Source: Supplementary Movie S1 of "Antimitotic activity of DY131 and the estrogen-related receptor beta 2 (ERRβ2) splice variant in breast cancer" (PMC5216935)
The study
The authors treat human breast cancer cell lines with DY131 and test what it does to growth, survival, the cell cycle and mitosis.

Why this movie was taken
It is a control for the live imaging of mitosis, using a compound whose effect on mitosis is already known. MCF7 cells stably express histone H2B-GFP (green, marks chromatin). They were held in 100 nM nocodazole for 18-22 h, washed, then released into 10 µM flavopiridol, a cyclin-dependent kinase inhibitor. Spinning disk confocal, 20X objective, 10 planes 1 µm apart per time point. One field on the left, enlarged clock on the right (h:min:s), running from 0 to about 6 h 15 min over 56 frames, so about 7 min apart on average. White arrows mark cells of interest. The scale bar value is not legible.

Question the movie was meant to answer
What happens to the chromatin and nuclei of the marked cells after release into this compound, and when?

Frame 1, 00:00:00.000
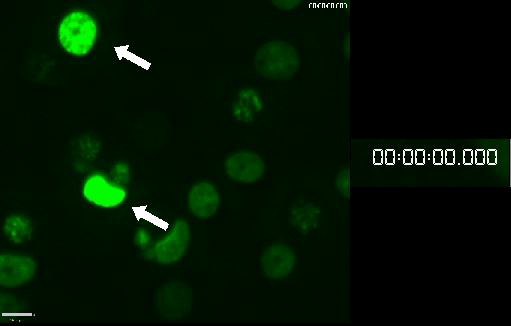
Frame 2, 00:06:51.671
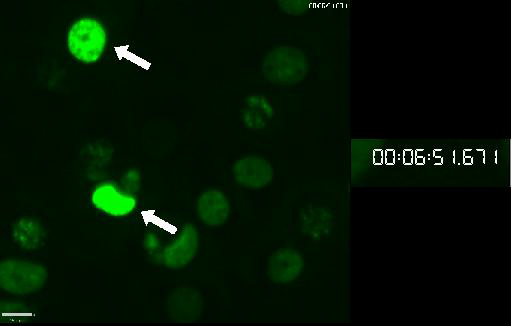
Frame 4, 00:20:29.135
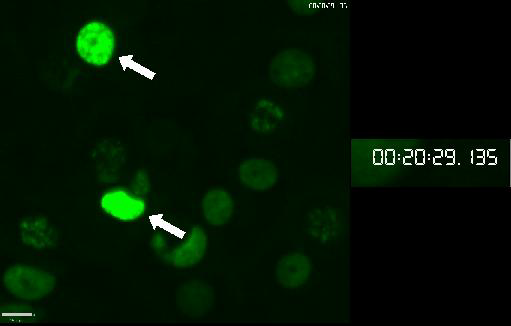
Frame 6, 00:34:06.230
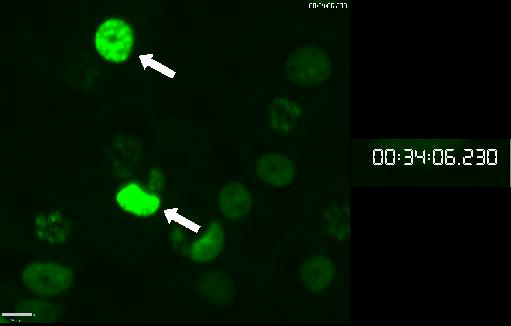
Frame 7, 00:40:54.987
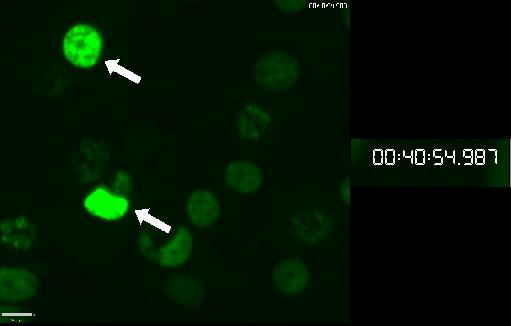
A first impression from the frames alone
Nuclei shift position before their chromatin condenses, then largely stop. The notes treat nuclear movement as stage drift, but these shifts remain when position is judged against other nuclei. Rough readings from the contact sheets place the oval nucleus about one nuclear diameter closer to the crescent's side of the field by 1 h 01 min. The lower marked nucleus and the lower right nucleus hardly move relative to the upper marked one. The shift slows around the time the chromatin collapses (1 h 08 to 1 h 15 min). The crescent nucleus moves the same way by roughly half as much and condenses later. The third cell repeats the pattern: between about 3 h 38 and 4 h 26 min its nucleus moves away from its speckled neighbour by almost half a nuclear width, mostly before it turns granular. It is known that cells retract and round as they enter mitosis, and that dynein and centrosomes can move nuclei in G2. My inference is that retraction or microtubule-driven nuclear movement begins before condensation is visible, and so could predict entry. Three cells is too few to be confident.

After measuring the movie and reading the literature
One nucleus slides before its chromosomes condense
In this film one of three nuclei clearly slides about its own width in the hour before its chromosomes condense; the other two move only about half a width, which some resting nuclei also do.

Cells about to divide loosen their grip, draw in and round up. The first reader suggested that here the nucleus shifts sideways before its chromatin visibly condenses, then largely stops. No test of cause was possible: only chromatin is labelled. The comparison with resting nuclei could be run, and clearly favours the claim in 1 of 3 named nuclei.

That one is the oval nucleus at the bottom. The field drifts by up to 37 px, so I judged each nucleus against six that never condense. Over the first ten frames it travels steadily towards the crescent nucleus by 1.1 of its own diameters, while the controls move 2-8 px. After it collapses at frame 12 its motion is slow and undirected. All four registration schemes agree. It is already moving when the film begins, so its earlier behaviour is unknown.

The other two are weak. The crescent moves half a diameter, but lies against the oval nucleus, is partly hidden by an arrow, and later drifts back. The lower-left nucleus moves half a diameter just before turning granular, but made a similar move earlier, continues for several frames, and falls to third of seven under affine registration. Moves of about half a diameter occur in 3 to 5 of 18 nuclei that never condense, including the lower right one the reader called still.

The other films do not settle it. In DMSO, the nucleus that later divides barely leads its best control and hardly speeds up in the last half hour. In 10 uM DY131, the condensing nucleus moves a quarter of its diameter and does not stop. The file s003 is no replicate: it is identical to this movie in every pixel, so one file is wrongly deposited.

Across five tracked nuclei, four move 0.46 diameter or more beforehand, but only two clearly slow afterwards. The likeliest reading is ordinary late-G2 displacement of the cell, with chance motility a close rival. Adhesion loss in G2, rounding before visible condensation, nuclear positioning by motors and faster S/G2/M cells are published; G2 fibroblasts with low persistence point the other way. Nocodazole washout confounds the first hour.

The source passages, Figure 8 and supplement text that I read give timing, volume and intensity, not nuclear position. What is left as new is one nucleus. A fair test needs many entries aligned to condensation, with a membrane marker and no prior nocodazole.

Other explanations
1. Chance interphase motility or contact with neighbours, about 38%. FOR: 3-5 of 18 non-condensing nuclei reach about 0.5 diameter; crescent and oval are adjacent and move the same way, so are not independent; windows overlap and nuclei were chosen because they condensed. AGAINST: the oval nucleus at 1.1 diameters.
2. Microtubule regrowth or respreading after nocodazole washout, about 8%. FOR: the oval nucleus moves during frames 1-10. AGAINST: same-frame controls move only 2.4-8.2 px, and the lower-left nucleus shifts at about 3.6 h.
3. Motor-driven nuclear positioning in G2, about 4%, untestable here. PMC2850381 measures centrosome-nucleus distance, not displacement across a dish.
4. Artefact, about 5% (drift, rotation, depth, arrow masking). AGAINST for the oval: survives affine registration; spacing to the crescent closes from 56 to 30 px. FOR: depth was not recoverable from the flattened movie, and its brightness and area vary somewhat (15.9-22.7; 776-1088 px); the arrow biases the crescent.

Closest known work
Nearest opened: PMC3763371, HeLa rounding begins before visible condensation, about 6 min before envelope breakdown. Same: shape change precedes visible condensation. Differs: minutes, not about an hour; cell length, not nuclear position.
PMC6122981 (opened): adhesion complexes lost in G2, hours before mitosis, in HeLa and U2OS. Differs: adhesion area measured.
PMC2850381 (opened): BICD2, dynein and kinesin-1 position nucleus and centrosomes before mitotic entry. Differs: no displacement relative to neighbours.
PMC3875446 (opened): S/G2/M colon cancer cells faster than G1 in mice (1.39 vs 1.09 um/min). Differs: not aligned to condensation.
PMC8648726 (opened): G2 fibroblasts show renewed local motion but low long-term motility and persistence. This partly speaks against a persistent shift being typical of G2.
PMC8014196 (review, opened): adhesion and traction fall in G2 and prophase.
PMC2791877 (abstract only): brief apical nuclear translocation before mitosis in zebrafish retina.
Left as new: only the timing and size in one MCF7 nucleus (1.1 diameters over about an hour, ending near condensation).

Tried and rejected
Drift as the whole cause: rejected for the oval nucleus. Rotation or stretch: oval unaffected, lower-left falls to rank 3 of 7 and the DY131 nucleus to 4 of 8. Replicate in s003: a copy. First null script crashed after one line, rerun in a check. Pooled window fractions (0.7-1.5% for the three half-diameter cases over ten frames; 0.5%, 7% and 16% over five) are not used as p-values: windows overlap and nuclei were chosen after condensation was seen. DMSO onset was set at frame 19 in a check and corrected to 18, seen in a check, for a check. DY131 nucleus N5 was left out near the frame edge. Speckled cells were not controls because they segment poorly. Nuclei entering late at frame edges were not tracked.

